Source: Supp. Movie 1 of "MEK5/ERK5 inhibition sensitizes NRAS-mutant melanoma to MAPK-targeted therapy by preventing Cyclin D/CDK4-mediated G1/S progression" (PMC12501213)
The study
The authors use inhibitors, gene knockout and overexpression in human NRAS-mutant melanoma cell lines to test how blocking the MEK1/2 and MEK5/ERK5 kinase pathways, alone or together, affects the cell cycle.

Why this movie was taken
It follows live BLM melanoma cells after long drug exposure. Cells stably carry an empty vector (EV, top row) or express Cyclin D1 and its kinase CDK4 (bottom row). Columns, left to right: untreated (Ctrl); the MEK inhibitor trametinib (Tram); trametinib plus the ERK5 inhibitor JWG-071 (Tram/JWG). Treated cells had two weeks of trametinib to induce resistance, then two more weeks of trametinib alone or with JWG-071; the treated conditions were then reseeded at equal density into multiwell slides. Phase contrast, no fluorescent marker. The printed clock runs from 00:00 to 72:00 (hours); 217 frames, so about 20 min apart. A scale bar is at bottom right; its length is not known here.

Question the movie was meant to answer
How do the cells behave over three days under each treatment, and does Cyclin D1/CDK4 expression make a difference?

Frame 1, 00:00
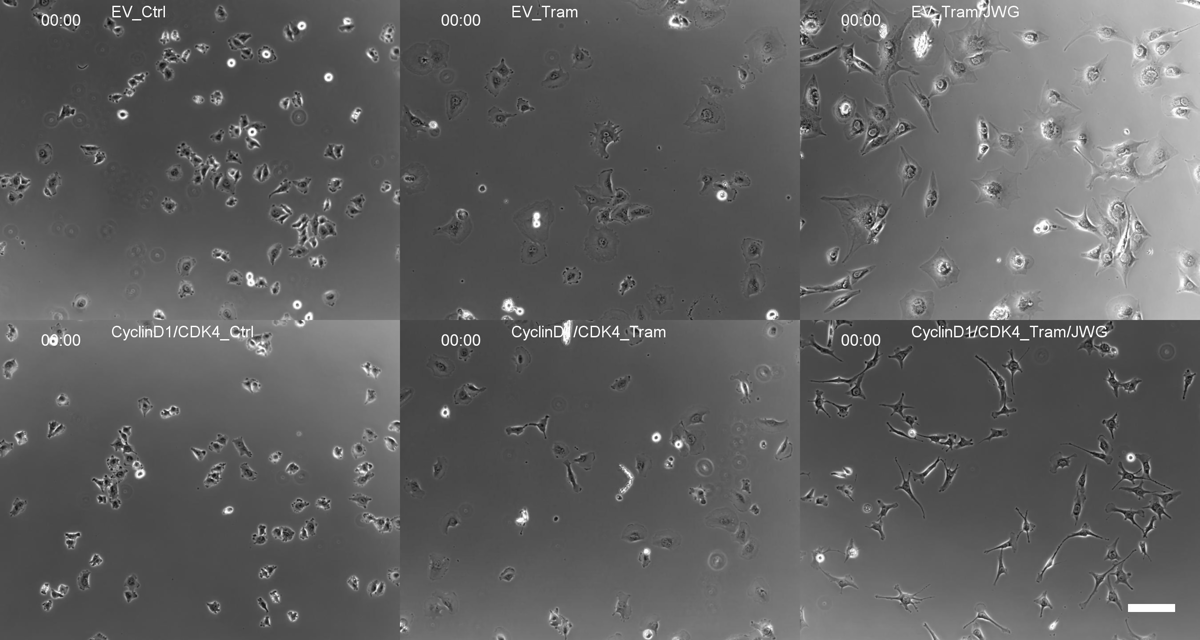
These BLM melanoma cells carry mutant NRAS, which keeps RAF, MEK1/2 and ERK1/2 active. In such cells ERK sustains Cyclin D1, and Cyclin D1 with CDK4 phosphorylates RB, releasing E2F to drive cells from G1 into S phase. Trametinib blocks MEK1/2, but NRAS-mutant melanoma responds by switching on the parallel MEK5/ERK5 route [PMC13068529]; JWG-071 closes that too. Supplying Cyclin D1/CDK4 from a transgene tests whether losing this G1 engine explains any arrest under the drugs.

The cells already differ by treatment, as expected after four weeks of drug exposure. Untreated cells in both rows are small and compact, many in pairs or loose clusters that may be recent sisters; the empty-vector field starts somewhat denser. Empty-vector cells on trametinib are generally flatter and wider. With JWG-071 added, many are strikingly enlarged and thinly spread around a distinct nucleus, some with long processes. That shape suggests cells that kept growing without dividing, perhaps senescent, although no marker here tests it. Cyclin D1/CDK4 cells on both drugs instead have small, narrow bodies, some slender and others star-shaped with several thin arms, so the transgene goes with a smaller size and different shape despite the same inhibitors.

Scattered round, bright cells could be mitotic, poorly attached or dying. One frame cannot show which populations are cycling; the coming divisions will.

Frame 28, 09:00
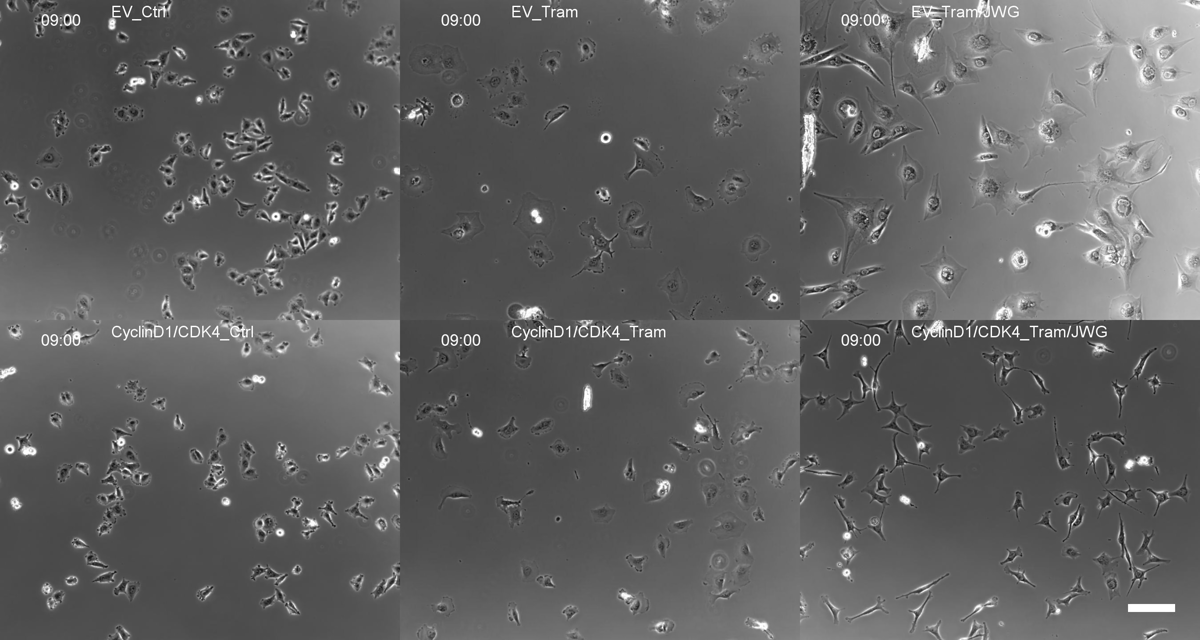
Over these nine hours the six populations begin to separate by cycling and movement. Both untreated lines look more crowded, with rounded cells coming and going among spread ones, as expected while NRAS-driven ERK signalling keeps them dividing.

Empty-vector cells on both drugs stay large and flat, and most can be recognised near their starting places. No clear division stands out, which fits a stable arrest with low motility, though nine hours is short. On trametinib alone, empty-vector cells crawl and regroup, and one rounded cell appears to give rise to a spread pair, so this arrest is probably incomplete.

Cyclin D1/CDK4 cells on both drugs keep moving and do divide. One star-shaped cell draws in its arms, is round by 02:40 and is two cells by 04:00; a slender neighbour is round at 04:40, a doublet at 05:20 and two elongating daughters by 06:00. A doublet also appears on trametinib alone. The transgene may therefore be restoring RB phosphorylation downstream of the blocked kinases.

Not every round cell is in an ordinary mitosis. On trametinib, one empty-vector cell rounds up by 03:00 and is still round at 09:00, and a bright doublet riding on a flat cell persists all nine hours; loose attachment, a stalled division or dying could explain them.

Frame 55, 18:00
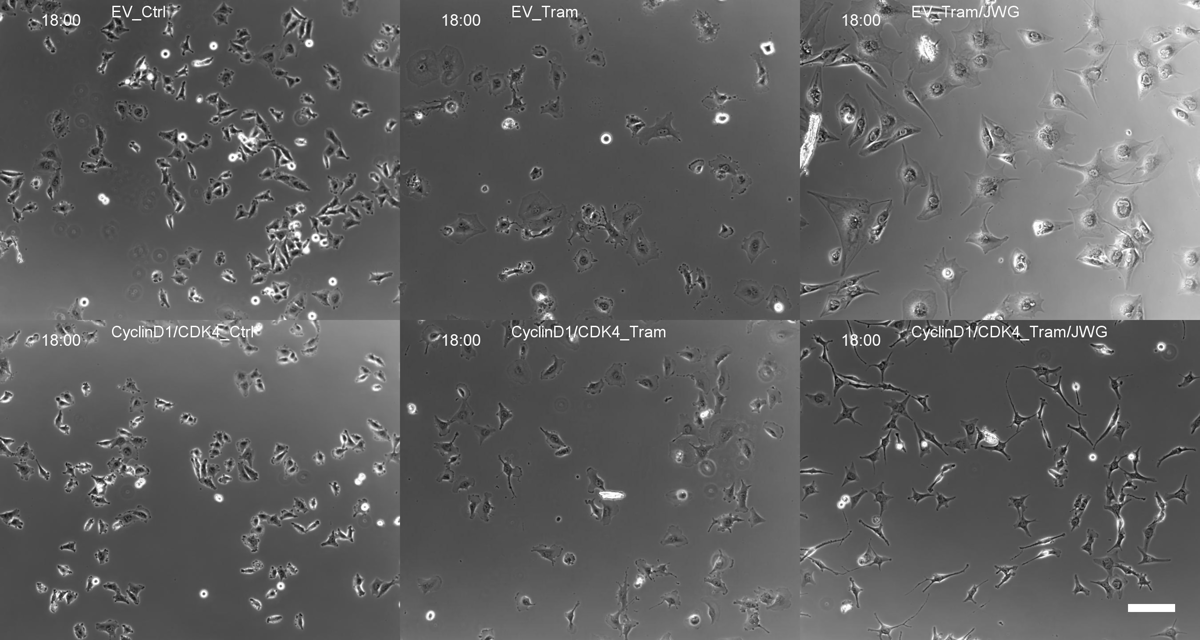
The cells are now separating by proliferation. Both untreated lines are clearly denser, and brief rounding keeps recurring among their compact cells, as expected while NRAS-driven ERK signalling carries them through G1.

On trametinib alone, empty-vector cells still divide: one is round at 15:00 and a spread, side-by-side pair lies there by 18:00. MEK blockade therefore seems to leave some G1 drive, perhaps through ERK5. The long-lived doublet begins to spread around 10:20 while a larger bright cell, probably the flat cell it was riding on, rounds up there, and several spread cells occupy the place by 11:20. One more cell in that group is round at 12:00, a doublet at 12:40 and spreading by 13:20, an ordinary quick division. Death of the doublet is thus unlikely; late attachment fits better.

Empty-vector cells on both drugs remain huge and mostly in place, with no clear increase, strengthening the case for arrest of division, although one crawls across open ground trailing a long, thin process, so motility is not lost. Cyclin D1/CDK4 cells on the same drugs stay small and motile, appear more numerous, and show changing round cells and close pairs. That supports continued cycling, probably through CDK4 phosphorylating RB, though migration into view could contribute.

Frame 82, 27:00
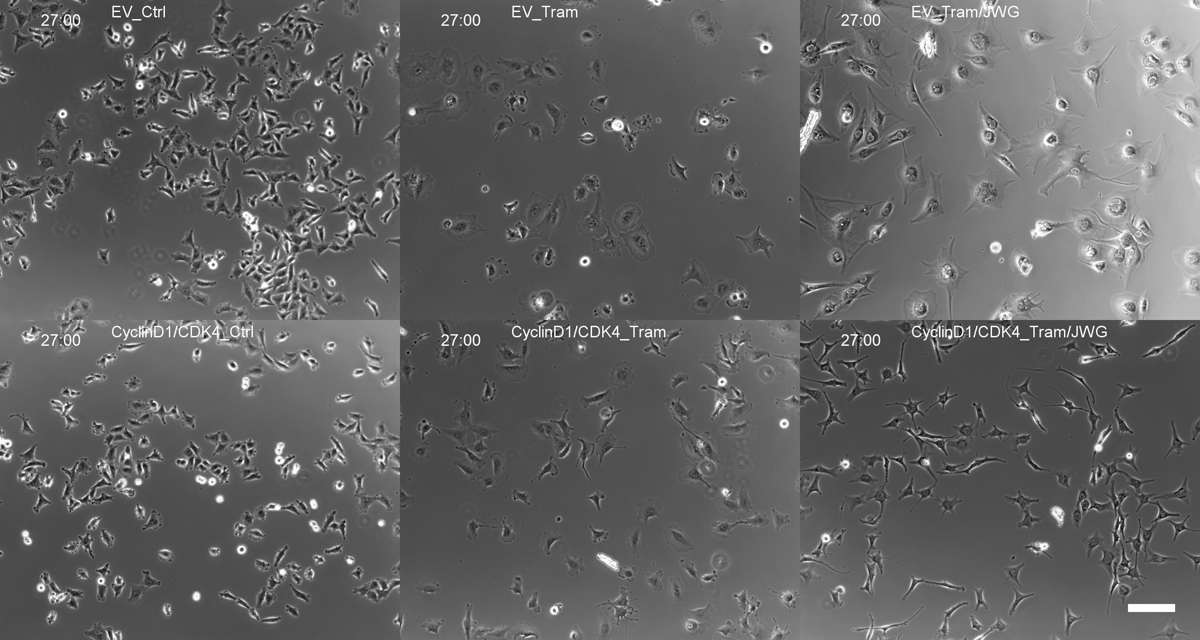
The untreated lines keep cycling. In Cyclin D1/CDK4 controls, one cell is round at 24:00, a bright doublet at 25:20 and gone from its place by 27:00, as expected for mitosis followed by daughters spreading. Empty-vector controls now form nearly continuous patches and are still denser, but they began denser; both lines have roughly doubled since 00:00. Extra Cyclin D1/CDK4 therefore gives no obvious advantage while ERK is active, probably because this G1 step is not limiting there.

Under both drugs, empty-vector cells show no clear increase: they reshape and extend processes but stay huge and mostly in place. The one that had crawled across open ground draws in its arms, is round by 23:00 and stays round without daughters, so rounding alone is not division. Cyclin D1/CDK4 cells on both drugs are denser, by roughly 40% since the start, especially where slender cells gather into strands. Division probably keeps them small by sharing out accumulated mass, though migration also contributes to these strands.

On trametinib alone, empty-vector cells remain sparse but have gained about a third since 00:00, as slow cycling would produce. The Cyclin D1/CDK4 cells, with passing round cells and doublets, have gained about two-thirds, a clearer rise.

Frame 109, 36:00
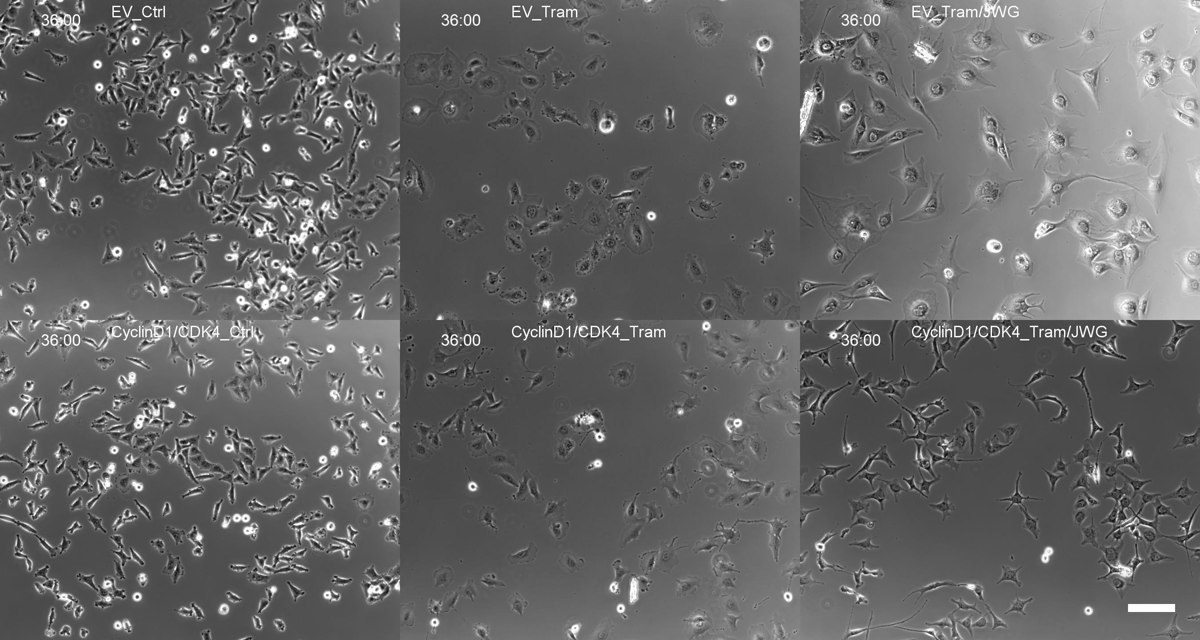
The untreated lines are cycling strongly, and the empty-vector controls show a burst of mitotic rounding. From about 30:00, round cells and doublets multiply in their densest patch, changing from view to view as density rises. Crowding has evidently not yet stopped these NRAS-driven cells. The Cyclin D1/CDK4 controls started sparser and have now drawn level in density, so a small advantage from the transgene without drug cannot be excluded, though one field each is weak evidence.

Under both drugs, empty-vector cells remain huge and in place, with no visible gain. Their two bright round cells near the spread cluster persist for nine hours, too long for ordinary mitosis, so the arrest holds. On trametinib alone, the large round empty-vector cell has now been round for over 30 hours, so it is stalled or dying rather than in normal division. The population is still sparse but about 1.6 times its starting number, so slow cycling is paying off.

Cyclin D1/CDK4 cells on both drugs stay smaller and motile, in both slender and star-shaped forms, with little net gain in this interval. One of them, already bright at 27:00, stays single until about 34:00 and is a joined doublet from 34:40, probably dividing after a long delay. On trametinib alone, new round cells suggest some cycling.

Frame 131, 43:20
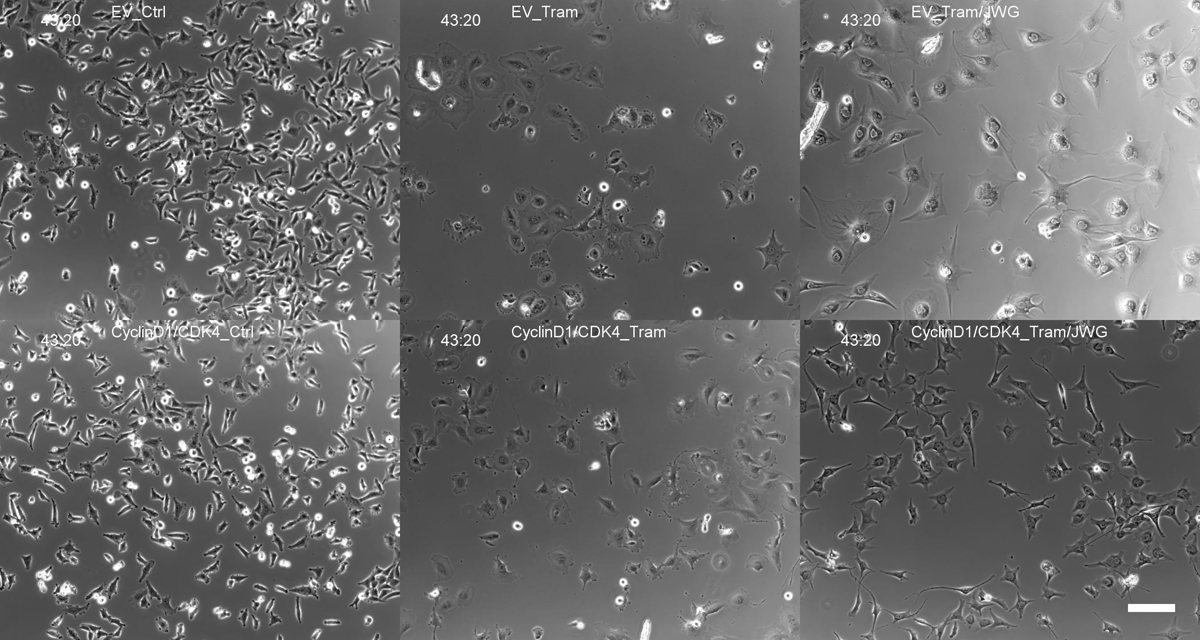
The clearest divisions now come from drug-treated cells. On trametinib alone, three empty-vector cells in one cluster are round at 37:00, each becomes a doublet by about 37:40, and spread cells occupy their places by 38:40: MEK blockade leaves a leaky cycle of otherwise normal, quick mitoses. Under both drugs, a Cyclin D1/CDK4 cell is round at 36:00 and splits into two daughters that pull apart, joined by a thin bridge, between 38:20 and 41:00. The doublet seen at 36:00 also spreads, although one part stays bright. These events fit CDK4 bypassing the blocked kinases, and this population looks somewhat more numerous. On trametinib alone, Cyclin D1/CDK4 cells show a new joined doublet, probably dividing.

The large round empty-vector cell on trametinib turns granular from 38:00 and sits as a lumpy sphere against its flat neighbours, so death after about 34 hours of rounding is likelier than late division.

Under both drugs, empty-vector cells remain huge and anchored, with no visible gain. One of their long-lived round cells has shrunk and the other looks granular, probably dying. Two more round up without daughters, including a small one that had crawled out of a group of three.

The untreated lines keep expanding. Empty-vector rounding peaks around 41:00 and eases by 43:20 as spread cells fill the patch; Cyclin D1/CDK4 controls also fill in.

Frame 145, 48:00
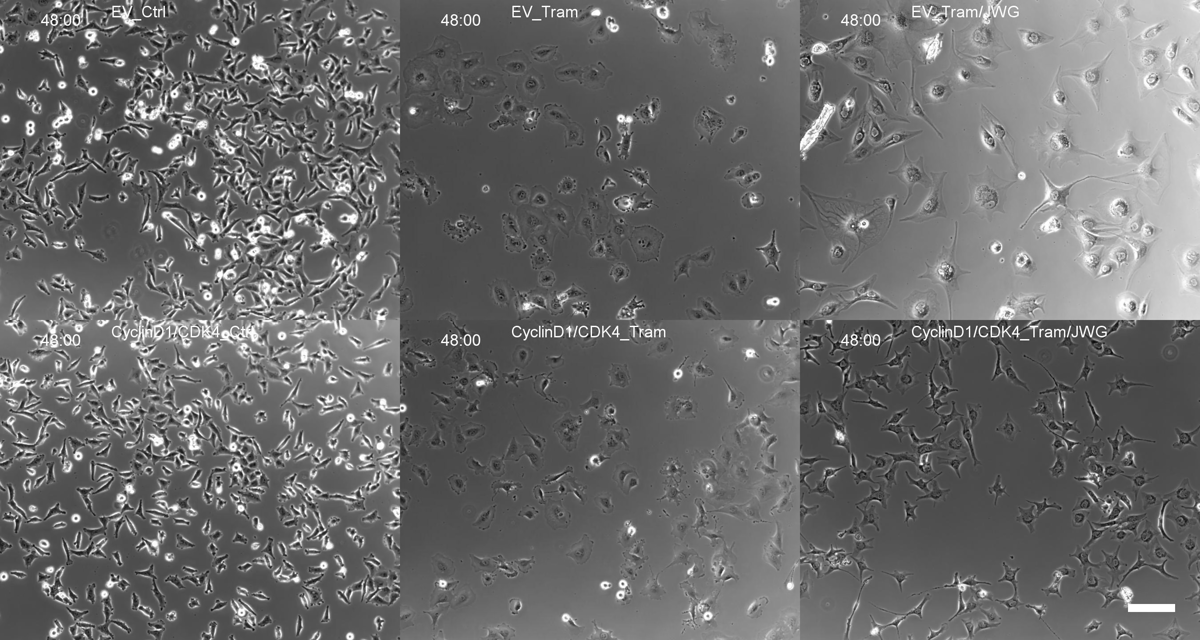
The untreated empty-vector cells enter another wave of mitosis. After the lull at 43:20, round cells and doublets multiply from about 46:20 and crowd several parts of the patch by 48:00. This could be a second, partly synchronous cycle after the 30 to 41 h burst, but lineages cannot be followed here. Cyclin D1/CDK4 controls also keep filling in, so ERK-driven cycling continues in both lines.

Under both drugs, empty-vector cells still show no gain. One large cell near the spread cluster contracts into a brighter star with long processes but does not divide, so the arrested cells still remodel their cytoskeleton. Their two long-lived round cells remain, with no daughters.

In Cyclin D1/CDK4 cells on trametinib, the doublet seen at 43:20 is gone and spread cells lie nearby, supporting division. With both drugs, these cells remain small and motile, but their number barely changes, so this interval adds little evidence of rescue. Empty-vector cells on trametinib stay sparse; one new bright pair may be dividing.

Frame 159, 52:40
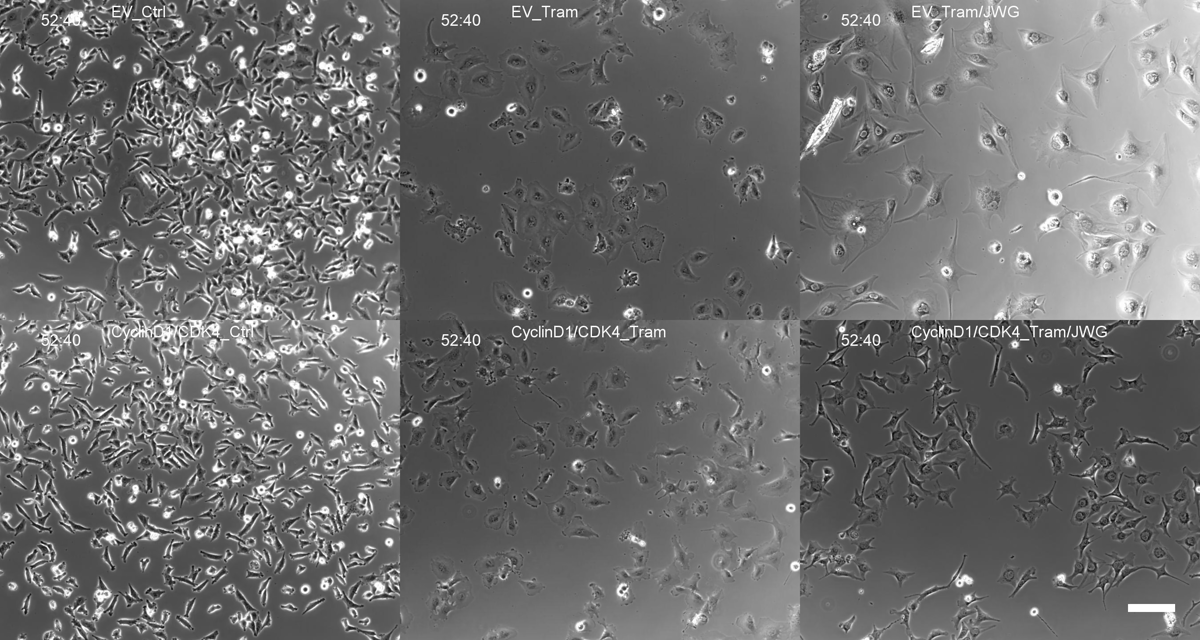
The untreated cells stay in heavy mitotic traffic. In the empty-vector controls, round cells and doublets crowd the dense patch from 48:00 to 52:40 with no lull, while spread cells begin filling its gaps. That weakens my idea of a discrete second wave; asynchronous ERK-driven cycling explains it as well. The Cyclin D1/CDK4 controls behave similarly.

Under both drugs, the empty-vector star-shaped cell draws in its long processes, brightens and is round by about 52:00. It could be entering mitosis, but no daughters appear, and detachment or death is equally possible. Its large neighbours stay in place and the population does not grow, so the arrest still holds.

On trametinib alone, the bright empty-vector pair flattens among spread cells, as dividing cells would, and new round cells appear; slow, leaky cycling fits.

Cyclin D1/CDK4 cells on both drugs keep reshaping and moving, with a few new bright cells but no clear gain. On trametinib alone, a new joined doublet suggests division. Any CDK4 rescue remains far below untreated proliferation.

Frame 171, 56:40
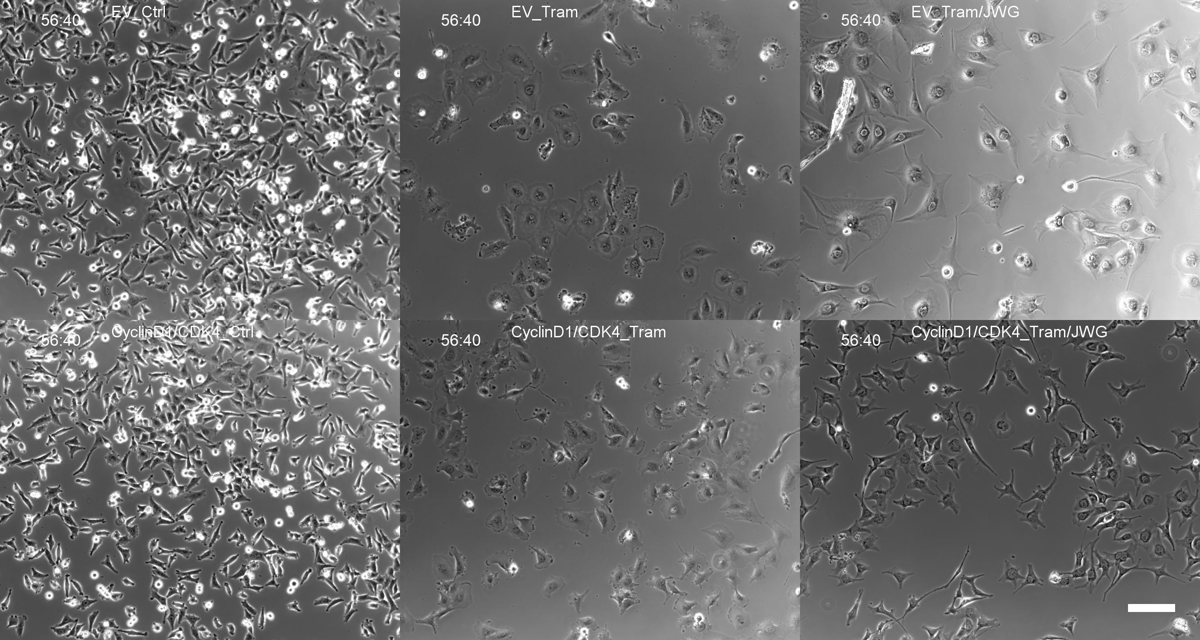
The untreated cells keep cycling as space runs out. In the empty-vector controls, round cells and doublets change from view to view and spread cells close in on the remaining gaps. Cyclin D1/CDK4 controls also stay rich in mitotic-looking cells, so contact with neighbours has not yet shut down ERK-driven cycling in either line.

Under both drugs, the empty-vector cell that rounded at 52:00 is still a single bright body at 56:40, only slightly drawn out where it touches the tip of a long process running to a giant neighbour. Nearly five hours without daughters or respreading is long for a mitosis, so a stalled division, failed adhesion or early death are all possible. Its giant neighbours keep broad sheets spread between their processes and hold their places, and the population still does not grow.

Empty-vector cells on trametinib form several new bright, lumpy clusters. These could be dividing or detaching cells; the field is still open, though numbers have by now nearly doubled since 00:00.

Cyclin D1/CDK4 cells on both drugs show new isolated round cells among small, star-shaped ones, consistent with some mitotic entry, but no clear gain in these four hours. On trametinib alone, round cells come and go without resolved daughters.

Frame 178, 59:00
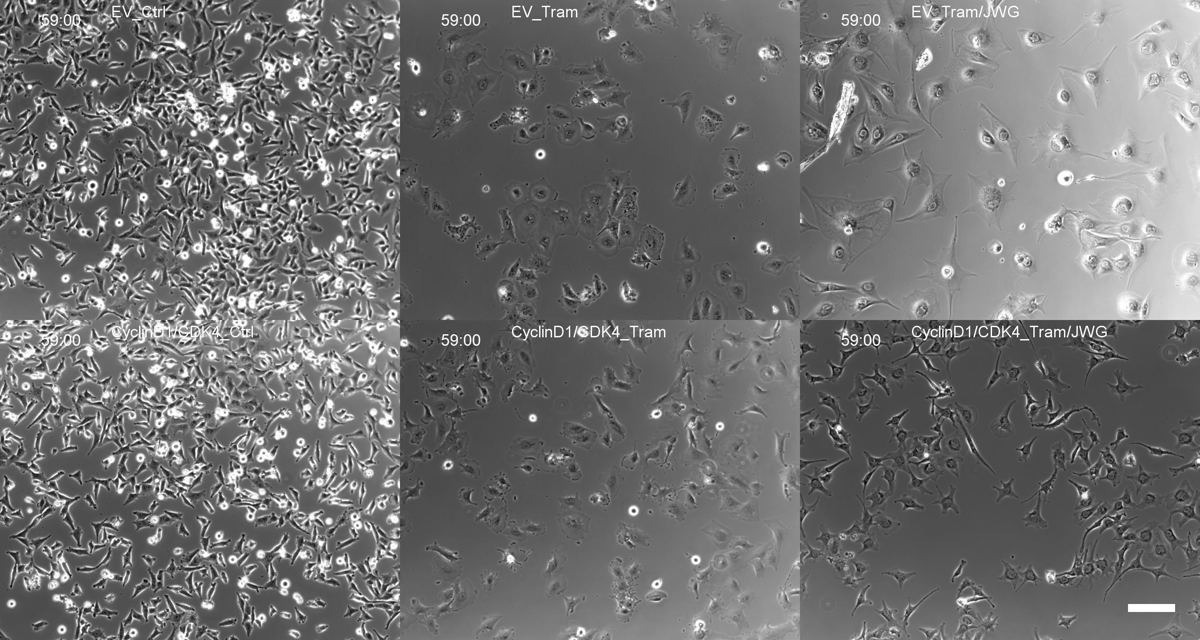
The clearest change is in the Cyclin D1/CDK4 cells on trametinib. By 59:00 more of them are compact and round, scattered across the field where mostly spread cells lay before, while earlier round cells have left their places. This turnover suggests more mitotic entry, as expected if CDK4 keeps phosphorylating RB despite MEK blockade, but detachment could look similar and daughters are not resolved.

Empty-vector cells on trametinib flatten from several of the bright, lumpy clusters seen at 56:40. That favours respreading, perhaps after division, over detachment.

Under both drugs, the isolated round Cyclin D1/CDK4 cells have mostly gone from their places and spread cells lie nearby, consistent with short mitoses, though numbers barely change. The long-rounded empty-vector cell instead becomes two-lobed at 57:20 to 58:00, then is a single sphere again at 59:00. A failed cleavage or violent blebbing would look like this; in other cells, overgrowth during a G1 arrest leads to prolonged, faulty mitoses on re-entry [PMC10659931]. Its giant neighbours stay put.

Untreated cells in both lines keep exchanging round for spread shapes, so ERK-driven cycling persists despite crowding.

